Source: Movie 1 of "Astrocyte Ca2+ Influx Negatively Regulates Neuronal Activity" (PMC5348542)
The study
The authors look at calcium in Drosophila astrocyte-like glia, whose fine processes enter the synaptic neuropil of the central nervous system, and test whether calcium entry into these cells affects neuronal activity and behaviour.

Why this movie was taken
It is part of the basic description of these glia, with no stimulus or calcium-channel manipulation. The astrocyte driver Alrm-Gal4 expresses myrGCaMP6s, a membrane-targeted calcium sensor (shown in grey, brighter when calcium rises near the membrane). The view is the ventral nerve cord of a live, undissected second-instar larva held between coverslips, ventral side facing the objective. It is a single panel: one optical plane in the neuropil layer, taken by spinning disk confocal. Acquisition was at about 9 frames per second; the video is stated to play at 2× real time. No clock is printed, and whether every acquired frame was kept is not stated. Scale bar 20 µm.

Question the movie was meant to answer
Does the astrocyte calcium signal change over time in an intact, unstimulated larva, and if so, where, over what area and for how long?

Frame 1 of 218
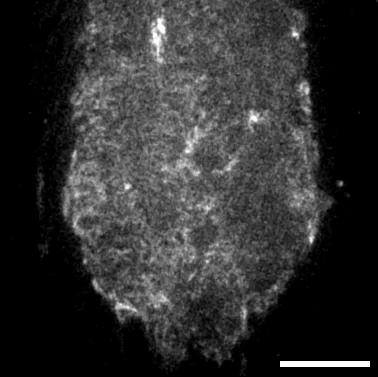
Astrocyte-like glia fill the neuropil of this larval ventral nerve cord, where neurons make their synapses. In work on Drosophila larvae, each hemisegment holds about six of these cells; their bodies sit at the neuropil edge and send finely branched processes inward to cover neighbouring, largely separate territories. The processes take up GABA and glutamate through transporters, and their calcium can rise by entry across the plasma membrane or release from internal stores, either locally in fine branches or across whole cells. Membrane-tethered GCaMP6s reports calcium close to the membrane, so it suits thin processes with little cytoplasm. With the larva intact and unstimulated, the recording tests whether these glia generate calcium changes on their own, and over what area and duration.

At the start, most of the astrocyte meshwork is at a low, fairly even calcium signal across the tapering cord. A few patches stand out: an elongated one about 10 µm long, several spots a few micrometres wide, and stretches along the lateral edges. These could be local calcium elevations, or places where membrane is dense or sensor abundant; only change over time can separate them. The small dim areas are probably unlabelled cell bodies, axon bundles or tracheae. Nothing suggests a cord-wide calcium rise.

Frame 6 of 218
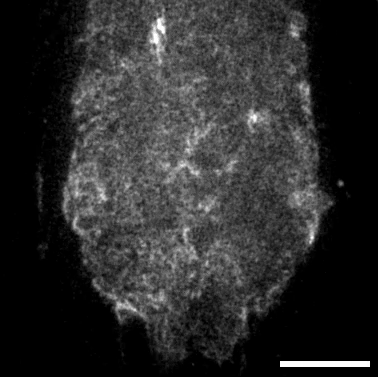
The astrocytes may already be showing two opposite local calcium changes, though neither is complete over this interval, which lasts only about half a second if every acquired frame was kept. A spot about 2 µm wide within the neuropil on one side of the cord fades steadily almost to the level of the surrounding meshwork, while a short branched stretch about 6 µm lateral to it brightens progressively. The fading spot could be a local calcium rise ending as calcium is pumped out or taken into stores; its loss by half in about 0.5 s is close to the fastest fall GCaMP6s can report (PMC5138832). The cord barely moves in the plane, so two neighbouring sites changing in opposite directions are hard to explain by sideways movement. Some thin branches at the midline and lateral edge also become more sharply outlined, however, so a slight shift in depth in this live larva remains possible.

The elongated patch and the compact spot on the opposite side stay bright. That fits either dense membrane or calcium rises that outlast this interval.

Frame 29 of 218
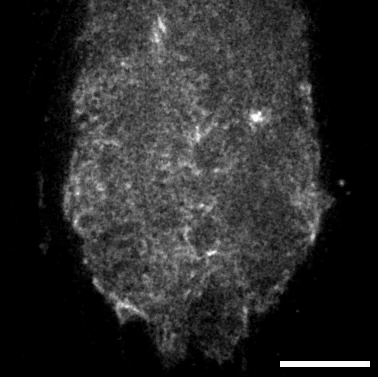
The astrocytes now show changes that could be local calcium microdomains, while most of the meshwork stays at its low level with no cord-wide rise. The branched lateral stretch that was brightening peaks about 0.3 s into this interval as one of the brightest sites on its side, then fades over most of a second (if every frame was kept). The spot medial to it, which had faded, brightens again briefly near the end in the same place. A rise and fall at one site, and a return at the other, fit calcium entering or being released in a few fine branches and then being cleared.

The elongated patch dims over roughly the last 1.5 s, leaving thin strands in the same place, while the compact patch on the opposite side becomes brighter and tighter. Opposite changes rule out bleaching or a shared calcium change as the whole explanation. Some movement in depth remains possible, since fine midline branches are redrawn and lateral-edge patches fade too.

A short stretch of process about 2-3 µm long near the posterior midline has just brightened sharply beside little-changed neighbours. This is a good candidate for a new microdomain event, but its time course is not yet known.

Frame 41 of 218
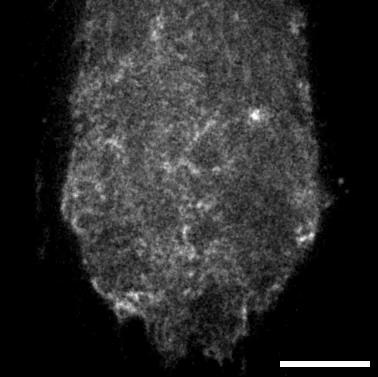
The astrocytes are still changing only in small, scattered places, but part of the change now looks like the cord moving through the optical plane. The bright stretch near the posterior midline holds for about half a second, then falls by half within roughly another half second (if every frame was kept). Its abrupt rise of nearly 80% and slower fall in place fit a brief calcium microdomain: the fall is close to the rate at which GCaMP6s itself lets go of calcium (half-time about 0.35-0.8 s in solution, PMC5138832). The tissue begins to shift during the fall, so loss of focus may have hastened it.

Meanwhile, at the posterior lateral edge, processes brighten into a looped outline about 4 µm across. That could be a local calcium rise, but a loop suggests membrane around a cell body or another profile entering focus. Branches at the opposite posterior edge and along the midline are also redrawn, and faint lengthwise strands appear anteriorly, as a depth shift would produce.

The elongated patch keeps dimming. The compact patch tightens slightly but stays bright through this redrawing, so it is either a calcium rise lasting several seconds or sensor-rich membrane; only its eventual decay would tell.

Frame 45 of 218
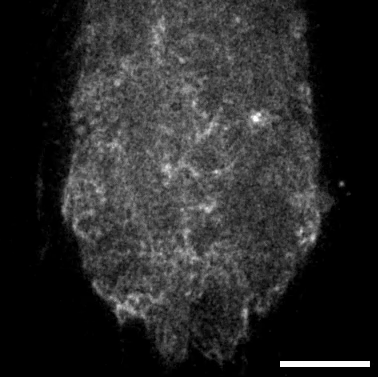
The astrocytes show no clear new calcium event over this roughly half-second (if every frame was kept); what changes mostly reflects the living cord moving. The compact patch and a small spot outside the cord both shift posteriorly by about 0.6 µm, and several midline branches shift similarly. This confirms the tissue motion that earlier notes could only infer, probably from body-wall or gut movement, though its source is not visible.

The looped outline at the posterior lateral edge breaks into separate spots while the tissue is moving, which favours membrane passing through focus. Its decline is gradual enough that calcium clearance could also contribute. A lateral branch on the opposite side also fades, while a midline cluster about 2-3 µm wide brightens mainly in the last frame, too recently to call a microdomain.

The compact patch travels with the tissue and stays bright, with a slightly wider lateral flank. It remains either a sustained local calcium rise or sensor-rich membrane; the flank alone does not show calcium spreading.

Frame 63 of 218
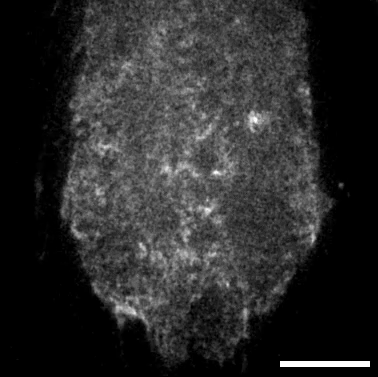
The astrocytes now give the strongest evidence so far for local, asynchronous calcium microdomains. Near the posterior midline, a cluster of processes about 4 µm across brightens abruptly mid-interval, then fades over roughly a second (if every frame was kept). A lateral branch on one side brightens just afterward and is already dimming. Two spots near the midline, about 8-9 µm apart, behave differently again: the more anterior one brightens in the first frames and then climbs slowly and stays bright, while the more posterior one, already fairly bright, strengthens only at the end. Neighbouring branches largely keep their shape and place, so depth movement explains these staggered changes less well than it explained earlier ones. The anterior spot's onset does follow directly on the tissue shift, so movement may contribute there.

A quick rise and slower fall fits calcium entering or being released within a few fine branches, then being cleared; this movie cannot tell which source. The different timings argue against one signal sweeping the cord.

The compact patch loses its tight core and becomes more ragged, about 4-5 µm wide. Calcium may be falling or spreading there, but movement could also do this.

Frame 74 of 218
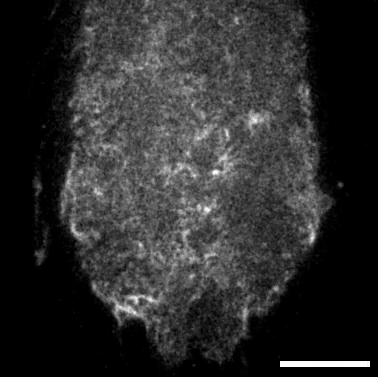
The astrocytes continue to change in small, unsynchronised places, with no cord-wide rise, over about 1.2 s (if every frame was kept). The lateral branch finishes dimming to a thin strand, completing a rise and fall that fits calcium being cleared from a few fine processes. Both midline spots stay bright throughout, and the more anterior one still climbs. Further posterior near the midline, a curved stretch about 3 µm long brightens within about 0.2 s and then fades within roughly a second. It lies exactly where the short posterior-midline stretch rose and fell at about 3-4 s, so the same process has probably fired twice, which supports a calcium event there over a passing focus change.

The compact patch also loses its bright core while staying in place. This weakens the idea of purely constant, sensor-rich membrane and suggests calcium there is falling. However, the lateral edges sharpen into thin outlines, strands separate at the posterior edge, and a structure outside the cord brightens, so the cord has probably shifted in depth again. That could contribute to the dimming, and to the strands newly outlined beside the more anterior midline spot, which are therefore weak candidates for calcium spreading.

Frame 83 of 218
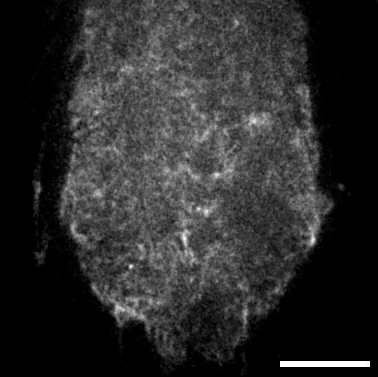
The astrocytes continue to show brief, unsynchronised calcium changes in separate parts of the neuropil, with no cord-wide rise, over about a second (if every frame was kept). Near the posterior midline, one thin process brightens progressively in the second half of the interval, until a stretch about 4 µm long stands out, with a fainter posterior continuation. Its build-up in place over several frames fits calcium rising in a single branch. Whether the fainter part is calcium spreading or the branch tilting into focus is unclear.

The more anterior midline spot peaks and then dims while remaining in position. It has been raised for over three seconds, so a long calcium rise now explains it better than constant, sensor-rich membrane. The compact patch persists with little further change.

A point about 1 µm wide appears late in the posterior neuropil on one side, too recent and small to call a microdomain. The posterior-edge strands also soften, so some depth movement continues and could contribute to the dimming.

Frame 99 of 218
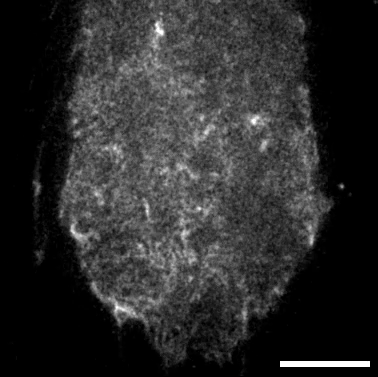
The astrocytes now produce several calcium rises in separate places within about 1.8 s (if every frame was kept), still with no cord-wide rise. Near the anterior midline, a stretch about 3-4 µm long goes from baseline to among the brightest sites within about half a second and stays bright. It lies within the place the elongated patch occupied before it faded, so those processes have probably become active again. The compact patch also regains its bright core in place. About 5-6 µm posterior to it, a spot 2-3 µm long then appears, peaks and starts to dim; the processes between them do not brighten, so a visible spreading wave is unlikely.

On the other side of the cord, a single thin process about 4 µm long builds up and persists. The posterior midline branch fades in place, completing a rise and fall of about two seconds that fits calcium being cleared. The 1 µm point holds its brightness for about half a second and then fades in place. At little over a second in all, it was probably a very small microdomain.

The anterior onset coincides with slight tissue motion, so depth movement may contribute, but uniform drift would not readily explain the staggered timings.

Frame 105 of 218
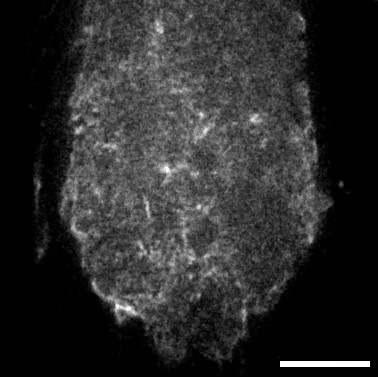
The astrocytes start a new local calcium rise near the midline while other sites decline, within about 0.7 s (if every frame was kept). A spot about 2 µm wide goes from barely above baseline to one of the brightest sites within roughly 0.4 s, then holds. It sits at the end of a curved branch that was already faintly visible and brightens only modestly. A short side process just posterior to the spot appears after it, so calcium may be entering a connected twig. With so few frames, the twig could instead be tilting into focus.

The anterior midline stretch loses most of its brightness, and the spot posterior to the compact patch nearly disappears, consistent with calcium being cleared. The single thin process persists. The compact patch and the spot outside the cord both shift anteriorly by about 0.6 µm, so movement may speed the apparent anterior decay. It does not readily explain the new spot's progressive build-up beside largely unchanged branches.

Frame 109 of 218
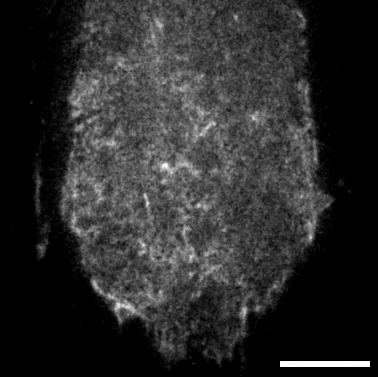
The astrocyte branch near the midline keeps its raised calcium signal over this half-second (if every frame was kept), while the tissue again shifts in depth. The spot at its end dims slightly but stays bright, and the curved branch joined to it, about 5-6 µm long, briefly becomes more continuous before softening. Calcium could be evening out along one process, but the branch may simply have lain better in focus. The short side process largely fades, too soon for GCaMP6s to report clearance easily, so the earlier idea of calcium entering a connected twig is weakened.

The compact patch dims and the single thin process loses its posterior half. The spot outside the cord nearly vanishes too, and several structures shift anteriorly by about 0.5 µm, so these losses cannot be credited to calcium clearance alone.

A spot about 1 µm wide appears in the anterior neuropil in the last two frames, too recently to call a microdomain. There is still no cord-wide rise.

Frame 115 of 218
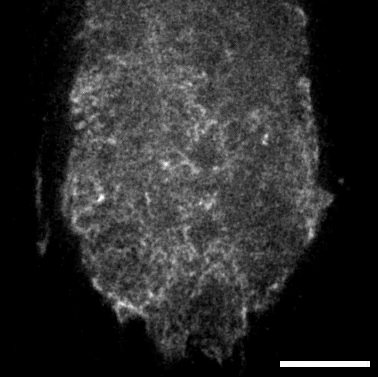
Astrocyte processes start a new local calcium rise in the lateral neuropil, while activity near the midline subsides, over about 0.7 s (if every frame was kept). A lateral spot about 2 µm wide more than doubles in brightness from a faint branch within roughly 0.3 s, then holds with slight dimming. It lies within about 1.5 µm of the lateral stretch that rose and fell near one second into the recording, so the same small branch cluster has probably fired again. A thin strand joined to it also becomes visible, but too faintly to show calcium spreading. The rapid rise and persistence fit calcium entering or being released within one small branch.

On the other side, as the compact patch dims, a pair of puncta together 2-3 µm long appears about 5 µm posterior to it, mainly in the last frame. This is probably the site that brightened and faded earlier, so it may be firing again.

The midline spot and the single thin process continue to fade, consistent with clearance, although redrawn midline branches show that depth still shifts. The 1 µm anterior spot vanishes, so it is not a convincing microdomain. There is still no cord-wide rise.

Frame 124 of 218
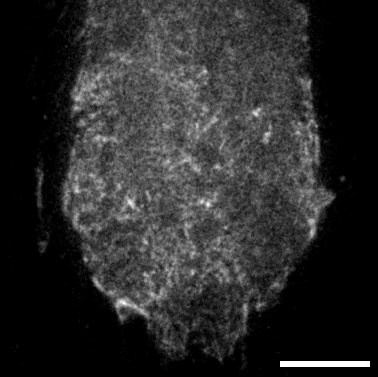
The astrocytes switch local activity to another site in the same lateral neuropil over about a second (if every frame was kept). The lateral spot fades with a half-time of about 0.6 s from its peak, near the fastest fall GCaMP6s can report, so calcium there was probably cleared promptly. About 7 µm toward the midline, processes then brighten from a faint smudge to a branched patch about 4 µm across within roughly 0.2 s, and are already dimming. Crossing strands brighten together, so calcium probably rises through a small branch cluster; with no clear bright path from the earlier spot, two separate microdomains are likelier than one spreading signal.

The midline spot sinks nearly into the meshwork, completing a rise and fall of about two seconds. On the other side, the compact patch regains a bright core in the last two frames, while the puncta posterior to it stay bright. This supports repeated activity at both sites, though sharpened posterior-edge membrane and a newly visible thin strand near the midline show that depth is still shifting.

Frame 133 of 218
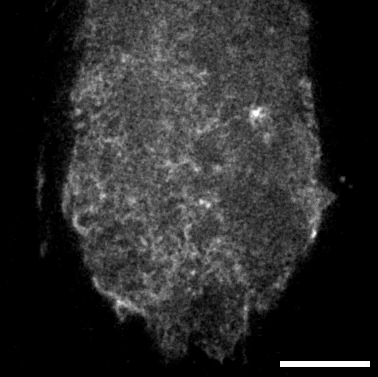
The astrocyte processes in the compact patch now produce the strongest calcium rise of this stretch, over about a second (if every frame was kept). The core brightens first, within roughly 0.3 s, and stays high. A dimmer surround then appears in the last few frames, widening the signal from about 2 to 4 µm. This order suggests calcium entering or being released at one site, then spreading into or recruiting adjoining fine branches, although out-of-focus light from a bright core could add to the surround. Constant sensor-rich membrane is now a poor explanation for this patch.

The puncta about 5 µm posterior fade as the patch rises, so the two sites are not simply driven together. In the opposite neuropil, the branched patch has also sunk into the meshwork, consistent with clearance.

Redrawn lateral-edge membrane shows continuing depth shift, but the patch grows in place while the spot outside the cord hardly moves. There is still no cord-wide rise.

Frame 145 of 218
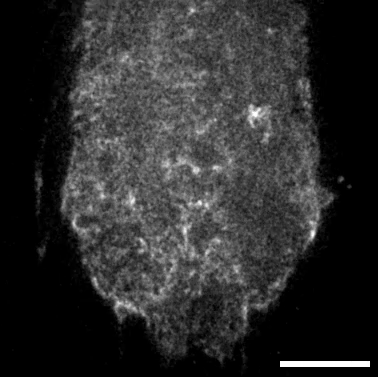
Calcium rises in a second part of the neuropil while the compact patch stays active, over about 1.3 s (if every frame was kept). In the lateral neuropil opposite the patch, astrocyte processes brighten from near baseline to a spot 2-3 µm wide within about 0.2-0.4 s, then fade over most of a second. This fast rise and slower fall fits a brief calcium microdomain. A smaller spot 6-7 µm more lateral brightens modestly and subsides too. Their spacing matches the pair described earlier, so the same sites have probably fired again, this time nearly together.

The compact patch's core dims slightly as its surround resolves into separate branches about 5 µm across, with an arm reaching toward the posterior puncta, which brighten again. This makes out-of-focus light a weaker explanation for the surround, and suggests calcium spreading into or recruiting adjoining processes. The sharper midline branches and lateral loop more likely reflect continuing depth shift. There is still no cord-wide rise.

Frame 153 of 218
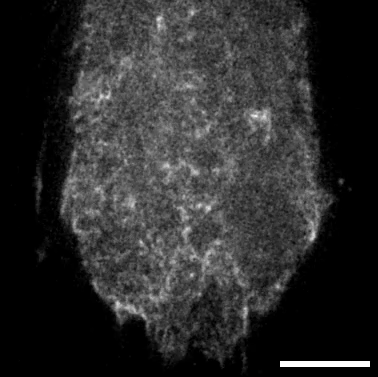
Astrocyte processes start another local calcium rise, now far anterior to the earlier lateral pair on the same side, while the previously active sites decline over about 0.9 s (if every frame was kept). In this lateral neuropil, a spot 1-2 µm wide goes from near baseline to bright within roughly 0.2 s, extends into a short branched stretch about 3 µm long, and then dims. A fast onset and slower fall beside little-changed neighbours fit a brief microdomain; the extension could be calcium spreading into adjoining twigs.

The compact patch loses its bright core gradually while its arm toward the posterior puncta stays visible, as expected if calcium is cleared from the core first. The lateral spot that fired last time also keeps fading. Midline branches dim together late and the spot outside the cord shifts by about 0.5 µm, so movement may contribute.

Near the anterior midline, a stretch about 3 µm long appears only in the last frame, too recently to call a microdomain. There is still no cord-wide rise.

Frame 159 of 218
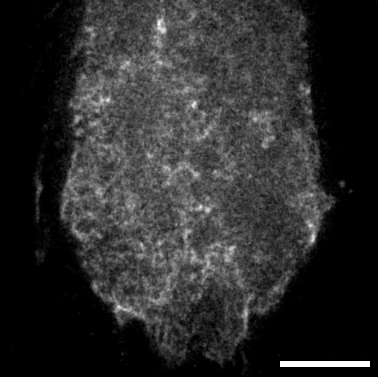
Astrocyte processes near the anterior midline confirm a calcium rise that the last note could only flag, over about 0.7 s (if every frame was kept). The 3-4 µm stretch reaches high brightness within about one frame and holds, probably at the site that fired earlier. A thin strand then becomes visible posterior to it, ending 6-7 µm away in a small branch point that brightens over the next two or three frames and then softens. This order suggests calcium spreading along, or recruiting, a connected process, though the strand may have tilted into focus.

Nearer the middle of the cord, a midline spot 1-1.5 µm wide appears within about 0.2-0.3 s and stays bright to the end, some 19 µm from the anterior stretch with no bright path between. It is probably a separate microdomain.

The compact patch keeps dimming while its posterior puncta persist, so clearance there is uneven. The spot outside the cord shifts posteriorly by about 0.6 µm, so movement may contribute. There is still no cord-wide rise.

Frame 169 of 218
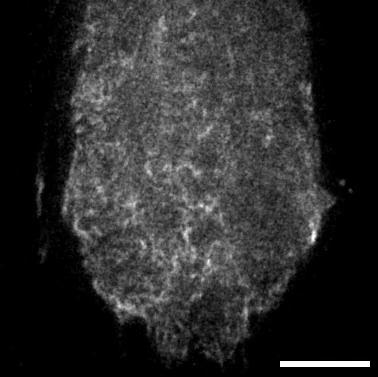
Astrocyte processes in the lateral neuropil opposite the compact patch start another brief calcium rise, over about 1.1 s (if every frame was kept). A spot 2-3 µm wide goes from a faint smudge to clearly bright within roughly 0.2-0.3 s, holds for a few frames, then softens into a dimmer, branched patch. Its position and shape match the inner site of the lateral pair, so this is probably its third rise. The outer site, slightly bright beforehand, dims as the inner one peaks, so the two need not rise together.

The anterior midline stretch holds, then fades to a diffuse strand over about half a second, consistent with clearance. The spot nearer the middle of the cord fluctuates before dimming. The compact patch sinks further while its posterior puncta persist.

Sharper edge membrane and faint lengthwise strands show another depth shift late on, so the curved process near the midline that appears only in the last frame is not yet a convincing microdomain. There is still no cord-wide rise.

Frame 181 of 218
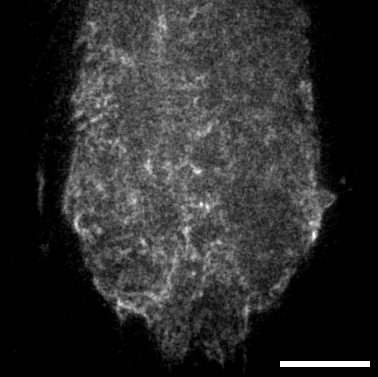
Astrocyte processes beside the midline turn a faint signal into a clear calcium rise over about 1.3 s (if every frame was kept). The curved process flagged last time does not vanish: it stays modestly bright for about half a second, then the same stretch, 2-3 µm long, rises within roughly 0.2 s to about twice its earlier baseline and becomes among the brightest sites in the neuropil. It holds for about 0.4 s and dims in place. This stepwise rise beside steady neighbours fits a small calcium increase followed by a larger one at one site, and makes a passing focus effect less likely. A spot about 10 µm away across the midline brightens later, as the first declines. The processes between them stay dim, so two separate microdomains are likelier than one spreading wave.

The anterior midline stretch, nearly spent before, brightens again for about half a second and fades, supporting repeated activity there. The puncta posterior to the compact patch finally sink toward the meshwork, as expected if calcium is cleared.

Posterior-edge membrane sharpens into continuous strands late on, probably from another depth shift, which may also contribute to the final dimming. There is still no cord-wide rise.

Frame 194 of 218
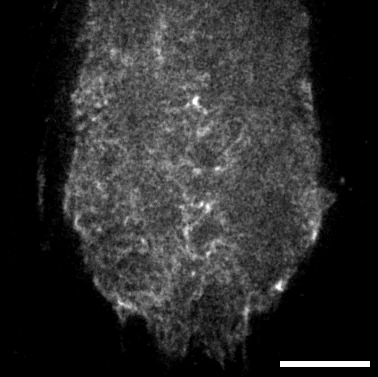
Astrocyte processes produce two new calcium rises almost together but with different durations, and a third shortly after, over about 1.4 s (if every frame was kept). Near the midline, a spot about 2 µm wide goes from a faint strand to among the brightest sites within roughly 0.3 s. It sits where a smaller spot rose and faded at about 17-18 s, so this is probably the same site firing more strongly. It then stays high while short twigs become visible at its base, so calcium may be spreading into or recruiting adjoining branches. About 12-13 µm away, a branched process about 5 µm long brightens, peaks within about half a second and fades to a thin strand, as expected if calcium is cleared. Near that strand's posterior end, a spot about 1 µm wide brightens as the branches fade. Calcium may have travelled along the process, but the link is faint.

At the posterior lateral edge, a spot about 2 µm wide nearly doubles in brightness within roughly 0.3 s and stays bright. The neighbouring edge membrane hardly changes, so this is probably a local calcium rise too, in a process at the margin of the cord. Posterior midline strands sharpen while edge strands soften, so depth is still shifting. There is still no cord-wide rise.

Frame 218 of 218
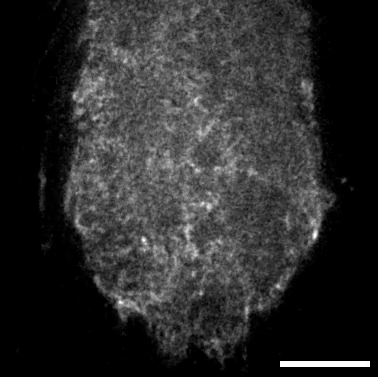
Astrocyte processes near the midline end the recording with one of its clearest local calcium rises, over about 2.7 s (if every frame was kept). The 1 µm spot flagged last time, at the posterior end of the strand, grows within about half a second into a bright stretch 3-4 µm long. Fine branches then light up beside it, making a fan about 6 µm long as the core begins to dim, and the whole site sinks into the meshwork over about a second. Core first, twigs later suggests calcium spreading into or recruiting adjoining processes, then being cleared. This is the more anterior midline spot that was raised at about 5-9 s, and a fainter set of twigs in the same arrangement flanked it then. One small branch cluster has therefore probably fired twice, more strongly the second time.

The midline spot anterior to the fan fades too. So does the posterior lateral-edge spot, completing a rise and fall of about two seconds in place. Midline puncta between the active fan and the cord's posterior end stay fairly bright, so sensor-rich membrane is possible there. A spot about 1 µm wide sharpens too late to call, as redrawn strands show another depth shift.

Overall, these unstimulated astrocytes show asynchronous, often repeated microdomains, mostly 2-4 µm long with some reaching 6 µm, and usually lasting one to two seconds, without a cord-wide rise. This movie cannot show whether calcium enters or is released; in later work on isolated larval cords, removing external calcium abolished such events (PMC7721441).

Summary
Astrocyte-like glia send fine branches among the synapses of the larval nerve cord, and membrane-tethered GCaMP6s reports calcium near those branches. Over about 24 s (218 frames at 9 per second, if all were kept), most of the meshwork stayed at a low signal while small sites brightened and dimmed out of step. Brief rises were already present early, in the lateral neuropil near 1 s and at the posterior midline near 3 s, but tissue movement at about 4-5 s made some changes hard to read. Clearer staggered rises came at about 5-7 s near the midline and in the lateral neuropil, then at about 9-11 s near the anterior midline. The compact patch was bright from the start, sank by about 13 s, rose again at about 14-15 s while widening into neighbouring branches, and had faded into the meshwork by the end. Several sites fired again at about 15-20 s, and a fan of processes near the midline rose and fell in the last 3 s. Rises usually took a few tenths of a second and falls longer, as expected if calcium enters or is released locally and is then cleared.

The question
Yes, the calcium signal changes without any stimulus, and the movie shows this clearly in kind but only partly in numbers. Rises occur in scattered processes, at the midline and laterally on both sides. Most are 2-4 µm long at half their peak brightness, with some reaching 6 µm, and last about one to two seconds at half height; the compact patch stays bright longer. Later work found 1.7 s in intact first-instar larvae and 5.5 s in isolated cords (PMC7721441). No cord-wide rise appears. The best evidence is in frames 45-63, 83-105, 109-133, 133-159 and 181-218. Of the frames shown again, 109, 153 and 218 show the compact patch dim, broad and then lost. One optical plane, depth shifts and no reference label leave exact sizes, durations and event counts uncertain, and cannot show which cell each site belongs to. Neighbouring frames share much of their noise, so onsets faster than about 0.2 s cannot be resolved.

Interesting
1. Many sites fire repeatedly. The inner lateral site rose about three times (near 13, 15 and 18 s), the outer lateral site three times (near 1, 12 and 15 s), and the posterior midline stretch twice (near 3 and 7 s). The mid-cord fan site and the spot anterior to it also rose twice, and the anterior midline and compact patch recovered. These may be fixed hotspots, as described in isolated cords, where the events persist when action potentials are blocked and depend largely on the channel TrpML (PMC7721441); about half lie close to tracheae there. Fairly sure of the repeats, unsure of what sets the sites. Test: longer volumetric recording with a calcium-insensitive membrane marker and labelled tracheae.

2. Some rises begin in a core and reach adjoining twigs later (frames 124-145 and 194-218). Calcium may diffuse, or recruit further entry or release. The fan site showed a similar twig pattern on both occasions, which suggests one connected branch cluster. Moderately sure, since twigs could tilt into focus. External calcium is needed for such events in isolated cords (PMC7721441), but that does not exclude release that follows entry. Test: faster volumetric imaging in sparsely labelled astrocytes, with store release blocked.

3. The compact patch outlasts most other sites, and its posterior puncta sometimes fade as it rises and persist as it falls. Clearance or calcium sources may differ between nearby branches, or between two cells, although single events can span the border between two astrocytes (PMC7721441). Low confidence. Test: multicolour single-cell labelling, correlation of the two sites across many events, and reduced calcium pumping.

